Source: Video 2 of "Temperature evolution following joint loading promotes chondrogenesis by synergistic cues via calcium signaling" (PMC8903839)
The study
Cartilage warms up when it is loaded repeatedly. The authors apply warming and/or cyclic compression to human fetal epiphyseal chondro-progenitor cells in hydrogels, measure expression of cartilage genes, and test the part played by calcium and by the ion channel TRPV4, which can let calcium into the cell.

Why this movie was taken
It is part of the drug tests on TRPV4, done on cells in flat (2D) culture without loading. Cells are loaded with the calcium dye Fluo-4 AM (green, brighter when calcium rises) and filmed live by spinning disc confocal microscopy. The TRPV4 antagonist GSK205 (10 µM) was put in the medium 1 h before imaging; the TRPV4 agonist GSK101 (GSK1016790, 10 nM) is delivered during imaging. A companion movie shows agonist without antagonist. The paper mentions a 50-70 s baseline before agonist for its example traces, and imaging up to 10 min; the exact moment of addition and the frame interval here are not given. Single panel, no clock or scale bar.

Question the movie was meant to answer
With the antagonist present, what does the calcium signal of individual cells do over time when the TRPV4 agonist is delivered?

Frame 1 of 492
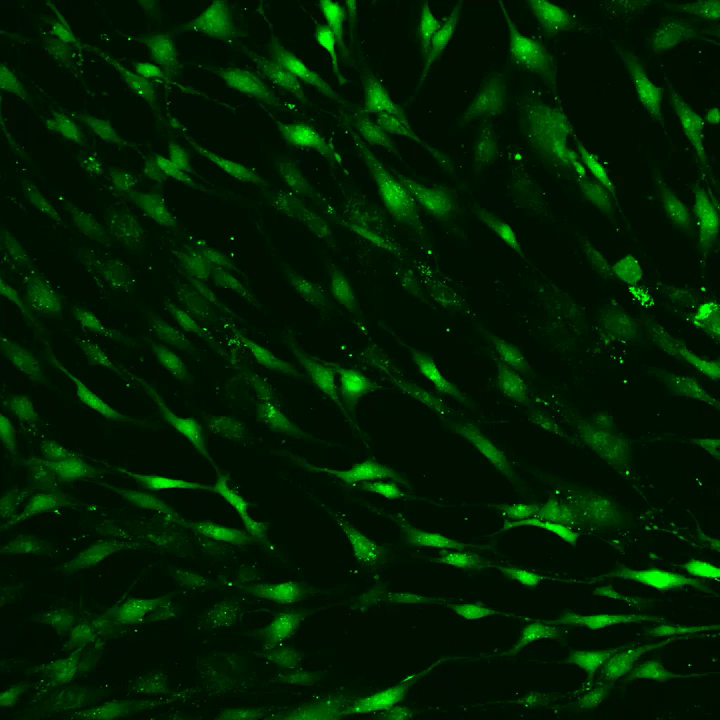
These human fetal epiphyseal chondro-progenitors hold cytosolic calcium at roughly 100 nM, as resting cells generally do, against millimolar calcium outside; pumps in the plasma membrane and endoplasmic reticulum maintain that gradient. TRPV4 is a cation channel in the plasma membrane that, in chondrocytes, links warmth, osmotic and mechanical cues to calcium entry, and store release can amplify that entry. GSK101 opens the channel directly, without heat or load, while GSK205, already present for an hour, should oppose it. The test is therefore whether calcium still rises, in how many cells, how strongly and how late.

The cells are probably at rest, since this should fall within the baseline, though one frame cannot exclude spontaneous transients. They are spread, spindle-shaped and locally aligned, with long thin processes, the fibroblast-like form such progenitors take on flat plastic or glass. Fluo-4 fills most cell bodies at moderate but unequal levels. Because the dye is not ratiometric, a brighter cell may simply be thicker or have loaded more dye, so each cell must be compared with its own baseline. Small bright puncta in and around cells are probably dye trapped in vesicles or debris, and a few rounded, intensely bright bodies may be damaged cells; neither is good evidence of signalling.

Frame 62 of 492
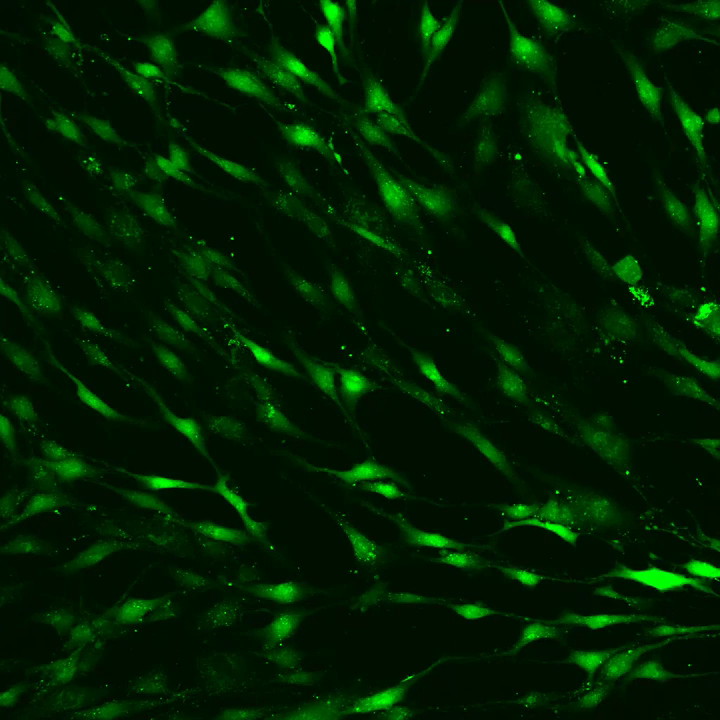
Most of the progenitors hold their resting calcium. The typical cell's Fluo-4 level changes by less than 1% and shapes stay the same, with no obvious bleaching or dye loss, so the quiet majority makes a usable baseline.

At least five cells depart from it, each on its own schedule. A spindle cell in the aligned group at lower right, already bright, brightens through most of the interval; its core nears saturation by about frame 30, so any further rise there is hidden. A cell near the centre-left climbs from about frame 30 and ends nearly half brighter. An elongated cell near the upper right edge climbs steadily from the start, and after about frame 40 a thin spindle cell above the centre and a broad spindle cell at upper left begin slower rises. All brighten along the cell body without changing form, which fits a cytosolic calcium rise rather than movement.

They lie far apart and the cells between do not follow, so no wave is spreading through the layer. These are probably spontaneous events: other human mesenchymal progenitors fire asynchronously without stimulation (PMC4999807), through IP3-driven store release plus store-operated entry (PMC5397732). Since agonist addition is unmarked, a few early responders escaping GSK205 cannot be excluded, and the quiet majority is not yet evidence of block.

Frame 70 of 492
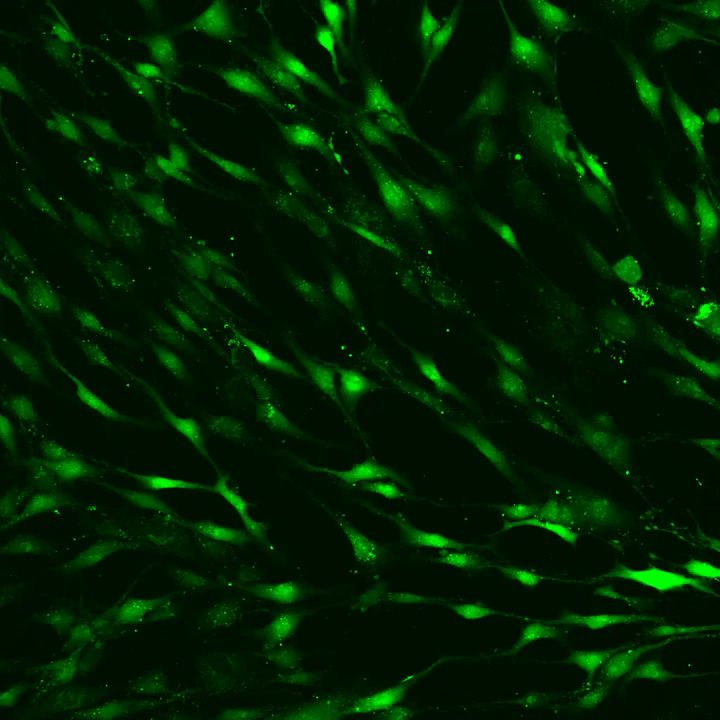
A few progenitors keep loading calcium while the rest stay at rest. Over these eight frames the typical cell changes by less than 1%, so its entry and leak are evidently balanced by extrusion and store uptake. The thin spindle cell above the centre and the broad upper-left spindle cell each gain about 7-8%, and the centre-left cell and the one near the upper right edge about 5%, so four of the rises begun earlier are still under way. No synchronous rise has begun, but this cannot be credited to GSK205 because the agonist may not have arrived.

The lower-right cell stays high; near-saturation could hide a further rise or a partial fall. A brief store release would usually be cleared within seconds to tens of seconds, so climbs lasting tens of frames favour continuing supply, though the real interval is unknown. Cells beside the risers remain quiet, so there is still no sign of calcium or a paracrine signal spreading between cells.

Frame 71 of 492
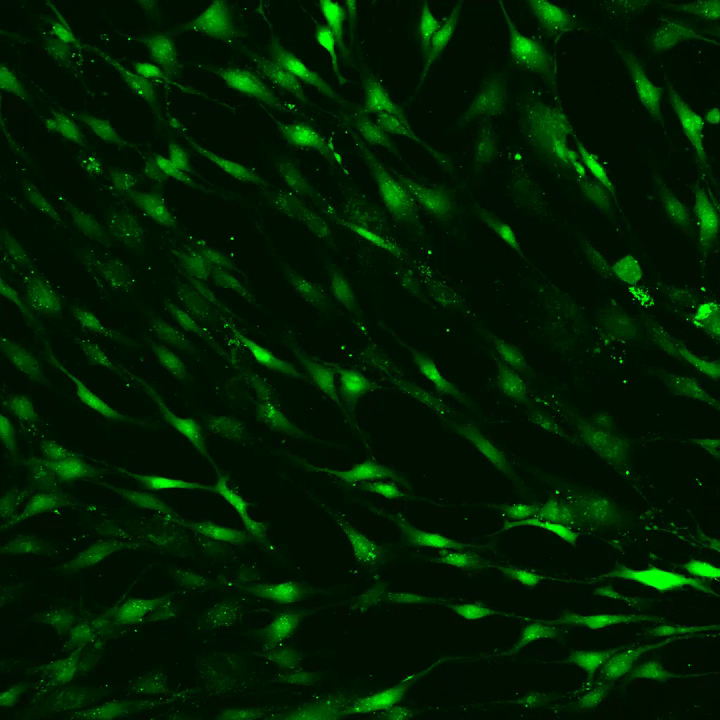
The recording is disturbed across this single step, and one progenitor stands out from the disturbance. Cells toward the lower right dim by up to about 15% and cells toward the upper left brighten by up to about 10%, in a smooth gradient across the whole layer. Calcium cannot change in so many cells with opposite sign by position in one frame, so this is probably a slight tilt of focus or illumination. Adding solution or touching the dish could cause it, so it may mark agonist delivery; that is a guess, though its timing would suit the paper's 50-70 s baseline if frames are about a second apart.

The core of the thin spindle cell above the centre jumps by about 17%, against almost no change expected at its place in the gradient. It was already climbing, but only by a percent or two per frame. A slightly different focal plane through this narrow cell could account for it; the other climbing cells show no such jump, so a long pause in filming is unlikely.

No cell changes shape, and no layer-wide calcium rise begins. The step says nothing about GSK205 yet, because unstimulated and blocked cells would look the same.

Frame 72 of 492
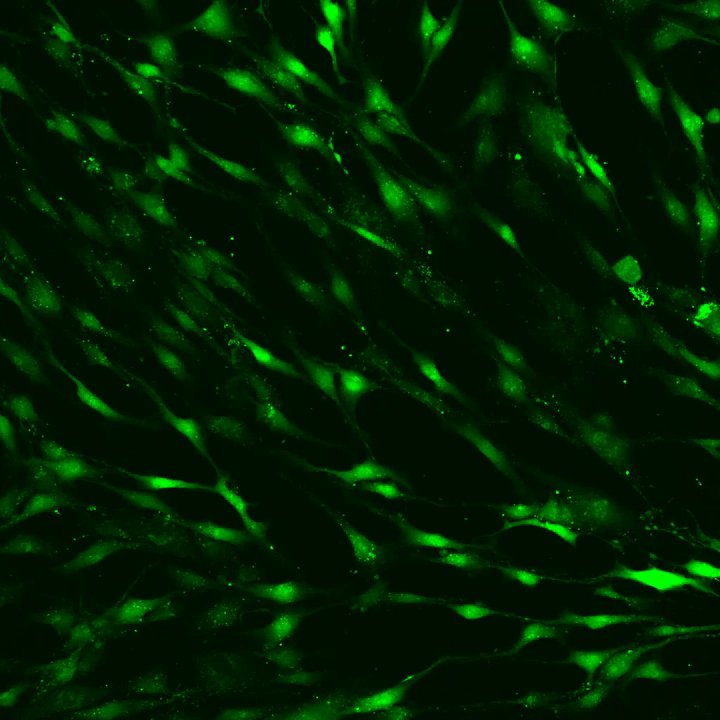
The progenitors show no new calcium event in this step; the layer is settling after the disturbance one frame earlier. Cells that had just dimmed, mostly in the centre and lower right, regain up to about 9%, and those that had brightened at upper left slip back by 2-4%. This opposite, position-dependent recovery belongs to the optics or recording rather than to calcium, so small changes here should not be read as entry or pumping.

The thin spindle cell above the centre keeps its new brightness while its surroundings settle, so part of its rise is probably real calcium continuing the climb it had already begun. The other bright cells remain high, without spread to the cells beside them, and no cell retracts or rounds up.

The step adds nothing on GSK205, since a layer that has only just met agonist, one that has not yet met it, and one whose TRPV4 is blocked could all stay this quiet.

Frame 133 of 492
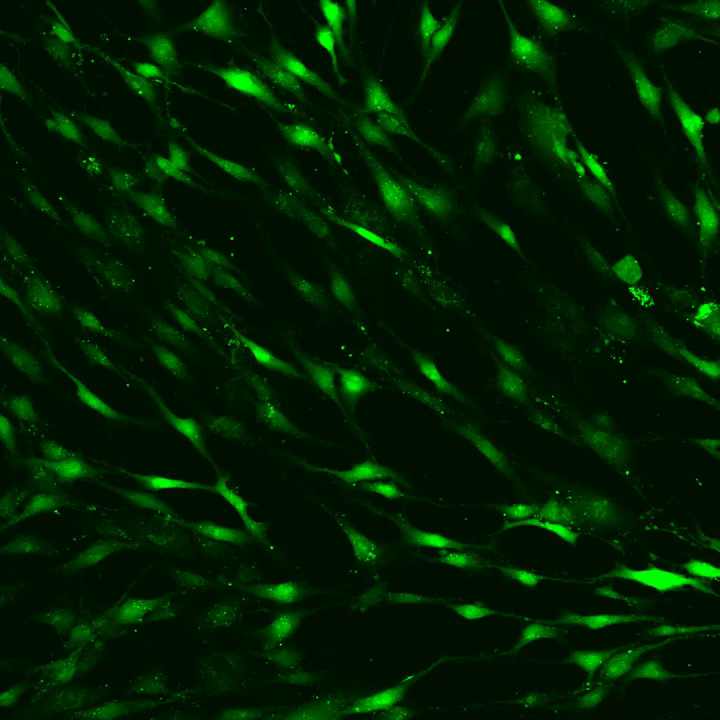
Several progenitors carry their separate calcium rises to a peak while the rest of the layer stays at resting level. The thin spindle cell above the centre climbs on to a peak near frame 113 and has just begun to ease; its core is saturated, so its flat top is partly a limit of the recording. The broad spindle cell at upper left climbs continuously and is brightest at the end, about 1.6 times its level at frame 72. The elongated cell near the upper right edge peaks around frame 113 and starts to fall, and the centre-left cell passes a broad maximum near frame 90. None changes shape, and cells between them stay quiet, so a travelling wave or shared messenger is unlikely.

The slow climbs and rounded peaks probably reflect supply outpacing extrusion, by entry, store release or both. These four rises began before the disturbance between frames 70 and 71; if that marked agonist delivery, they started without it. Escape from GSK205 could still have added to them. No layer-wide response has appeared, which fits block if agonist is present.

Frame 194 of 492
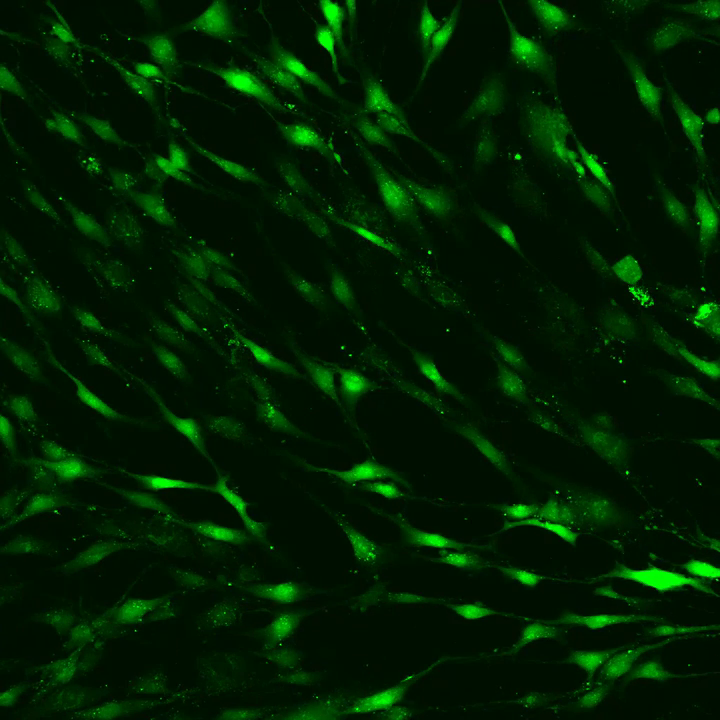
Calcium clearance now outpaces supply in most of the progenitors that had been high, while the rest of the layer stays at its resting level. The thin spindle cell above the centre falls gradually through the interval, by about a quarter; its saturated core hides this until around frame 160. The elongated cell near the upper right edge loses about a third and is back near its starting level, and the centre-left cell fades by about 15%. None changes shape, and neighbours keep their Fluo-4 signal, so bleaching or focus drift is unlikely. The likely cause is less entry or store release, with plasma membrane and endoplasmic reticulum pumps restoring low calcium.

New slow rises start elsewhere. A dim spindle cell toward the left side brightens by about a third, one of a touching pair at upper left begins to climb after about frame 150, and a small cell in the lower right group gains about 10%. The broad upper-left cell is just past its peak, and the lower-right cell remains near saturation, so a partial fall there would be hidden.

These slow, reversible, unsynchronised events look more like individual spontaneous transients than a shared agonist response, though weak escape from GSK205 remains possible. The absence of a layer-wide rise still fits block, if agonist has arrived.

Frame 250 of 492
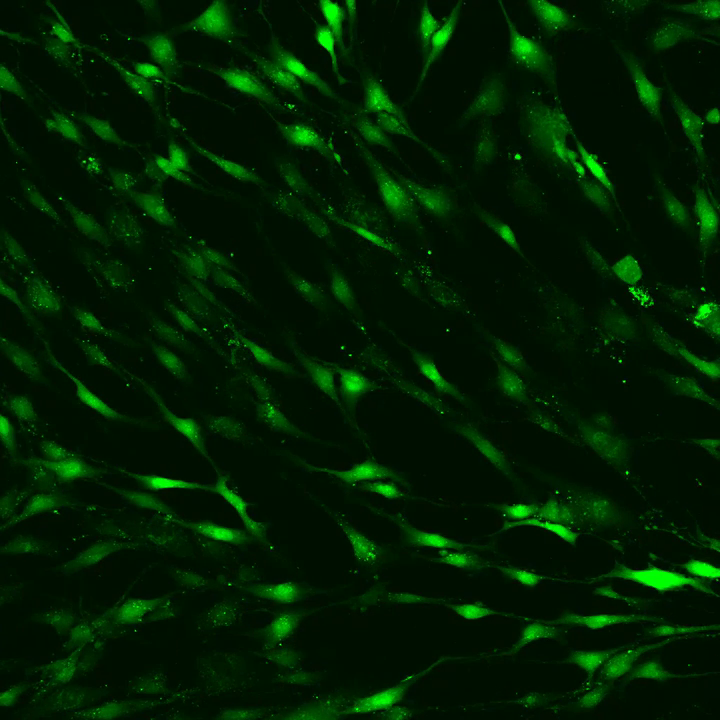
Recovery is the dominant process: five progenitors with raised calcium bring it down. The broad upper-left spindle cell, already easing, dims faster after about frame 200 and loses about 30%, though it still ends above its resting level. The thin spindle cell above the centre falls until about frame 230 and then levels off above where it started. The centre-left cell and the one near the upper right edge each lose over 20%, and the dim spindle cell toward the left side peaks near frame 199 and declines.

All keep their shape, and nearby cells hold their Fluo-4 level, which argues against bleaching or focus drift. Entry or store release has probably waned, leaving calcium pumps to restore rest. The slow decay suggests that some entry persists, rather than a single brief store release.

A few cells move the other way. A cell at the top right corner starts a slow rise after about frame 205, a broad cell at the top edge after about 230, and the small cell in the lower right group keeps climbing. The near-saturated lower-right cell remains high. If the movie spans about 10 min, agonist has probably been present for minutes; the quiet majority then fits TRPV4 block, though only the agonist-alone comparison can show that.

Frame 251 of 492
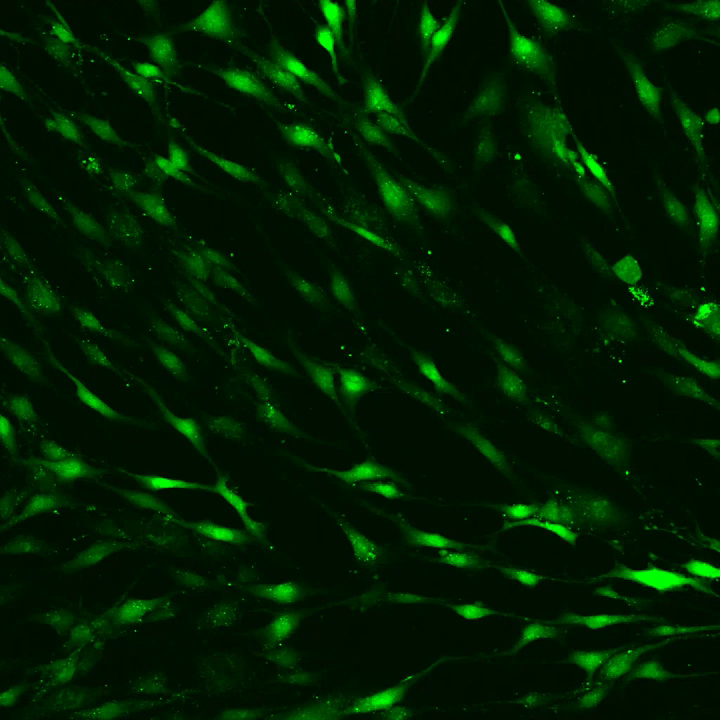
The progenitors hold their calcium steady over this single step. Fluo-4 in the spindle cells at the centre of the layer, in their processes and in their dim neighbours matches the previous frame to within flicker, and no cell starts a rise or changes shape. Entry and leak therefore still appear matched by extrusion and store uptake.

The cells that were recovering show no measurable further fall, as expected if their clearance takes tens of frames. The lower-right cell remains near saturation, so it could be holding a sustained calcium load or slowly losing it unseen.

The step adds no new evidence on GSK205. The layer is still quiet at about the movie's midpoint, which remains compatible with TRPV4 block, but the time of agonist addition is unknown.

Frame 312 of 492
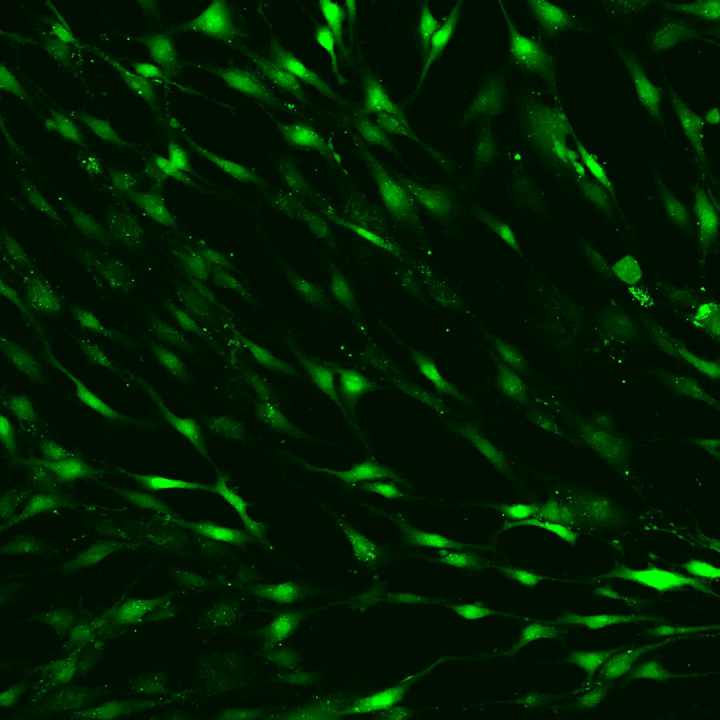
Most progenitors keep calcium steady, but several scattered cells are slowly loading it. The broad cell at the top edge brightens by about 20%, the cell at the top right corner by about 15%, one of the touching pair at upper left by about 12% and the small cell in the lower right group by nearly 10%. Each follows its own gradual course without changing shape, and the other cell of the touching pair gains very little. Supply therefore seems to exceed removal cell by cell, not across the layer.

The thin spindle cell above the centre, which had recovered partway, starts to rise again near frame 300, so a cell that has fired and recovered can fire again. The broad upper-left cell and the dim cell toward the left side finish most of their recovery, and the centre-left cell fades further. The lower-right cell is still near saturation, so its true calcium course remains hidden.

If the movie lasts about 10 min, this is well after the likely agonist addition, and still no collective rise has begun, which is more compatible with GSK205 block than the single-frame steps were. The active cells show that dye and calcium machinery work in at least some cells, although spontaneous activity and weak escape from block would look alike here.

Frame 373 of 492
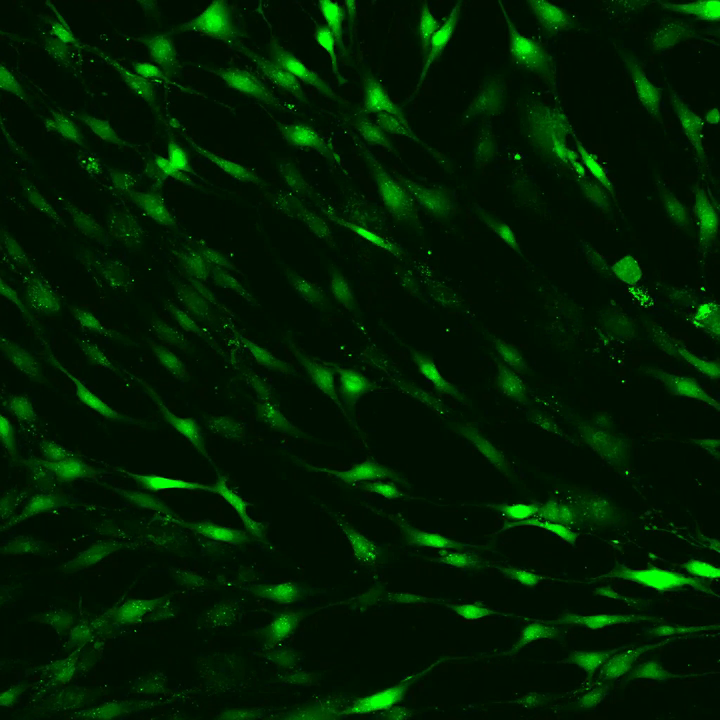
More progenitors raise calcium, two of them strongly, while the layer as a whole stays at rest. A dim spindle cell near the right edge, level with the middle of the layer, leaves baseline around frame 315-322, climbs to two to three times its resting signal, peaks near frame 348 and is falling by 373. Its long process brightens with the body, so the rise is cell-wide. A fast rise with slower decline suggests store release, perhaps with some entry, followed by pumping. The cell at the top right corner, which had been climbing slowly, accelerates after about frame 350 and is about 1.8 times brighter by 373.

Other cells change more slowly. One of the touching pair at upper left and the small cell in the lower right group keep climbing, the broad cell at the top edge peaks near frame 353, and the thin spindle cell above the centre reaches a second, lower peak around the same time. These cells are far apart and those between them stay at rest, so no wave links them.

Calcium signalling machinery and dye therefore still work in at least some cells, and the quiet majority is not simply unresponsive dye. Spontaneous transients seem likelier than a shared TRPV4 response, but late, partial escape from GSK205 cannot be excluded.

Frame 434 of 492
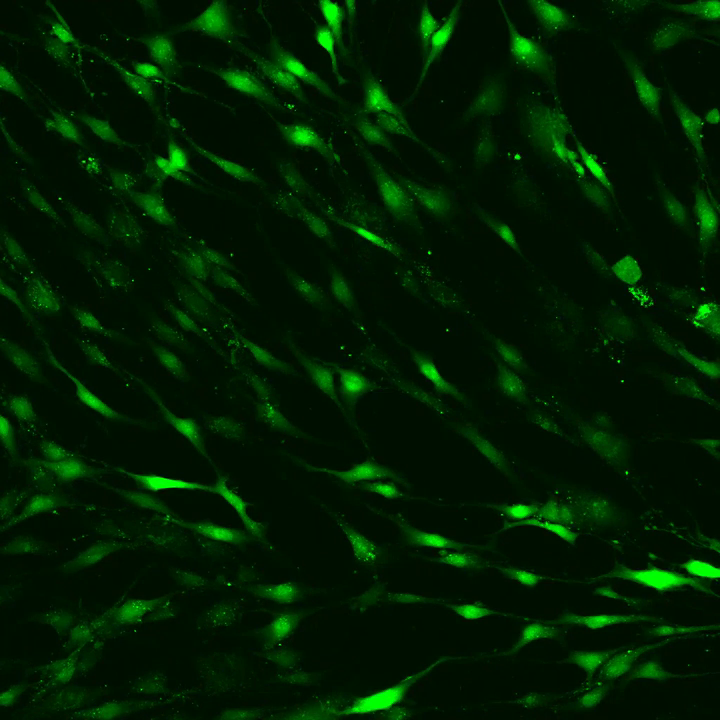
Clearance dominates in the strongest responders. The spindle cell near the right edge completes its transient: Fluo-4 in its body and process falls quickly to about frame 393, then more slowly, ending at or slightly below its dim level before the rise. The cell at the top right corner peaks near frame 377 and loses about 40% of its signal from frame 373, and the broad cell at the top edge loses over a quarter. They keep their shape and nearby cells hold their signal, so pumping into the store and out of the cell is the likely cause, not dye loss. If frames are about 1.2 s apart, the right-edge cell recovers in roughly a minute, slow for one brief store release, so some entry probably continued.

Other cells load calcium meanwhile. A large spindle cell at the bottom edge, left of which the cells are dim and quiet, brightens by about a fifth and peaks near the end. A dim cell beside the upper end of the thin spindle cell gains about the same, and the cell beside the near-saturated lower-right cell brightens slightly and stays up. Contact could allow coupling there, but its neighbour has been high for hundreds of frames, so an independent rise is likelier.

Most progenitors remain at rest. These scattered, reversible events still fit spontaneous signalling with TRPV4 largely blocked, although partial escape from GSK205 remains possible.

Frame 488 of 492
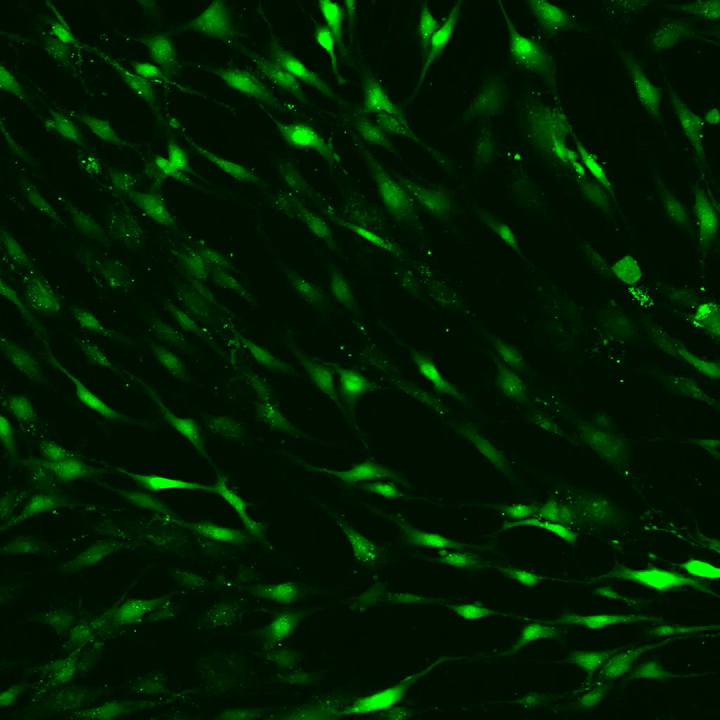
One more progenitor raises its calcium clearly while the layer around it stays at rest. A broad spindle cell in the upper part of the layer, left of the midline, gains about a quarter; its rise slows after about frame 450 but is still continuing at the end, with no change of shape. The signal is strongest over its thick centre, where there is more dye, so this need not mean a nuclear calcium rise. Supply, from entry or store release, still outpaces pumping in this cell.

Clearance continues elsewhere. The cell at the top right corner falls by about 40%, back to its resting level, the small cell in the lower right group loses over 20%, and the broad cell at the top edge, the large bottom-edge cell and the thin spindle cell above the centre dim by roughly 10-17%. Cells between them stay steady, so the changes look private to each cell.

With the movie almost over, no collective rise has appeared. In the agonist-alone companion, most cells rise, often repeatedly, in a staggered burst during the second half of a film of the same frame count. Sparse, slow and mostly reversible events here therefore fit TRPV4 largely blocked by GSK205 over spontaneous signalling. Weak escape remains possible, and nothing in this movie itself proves that agonist arrived.

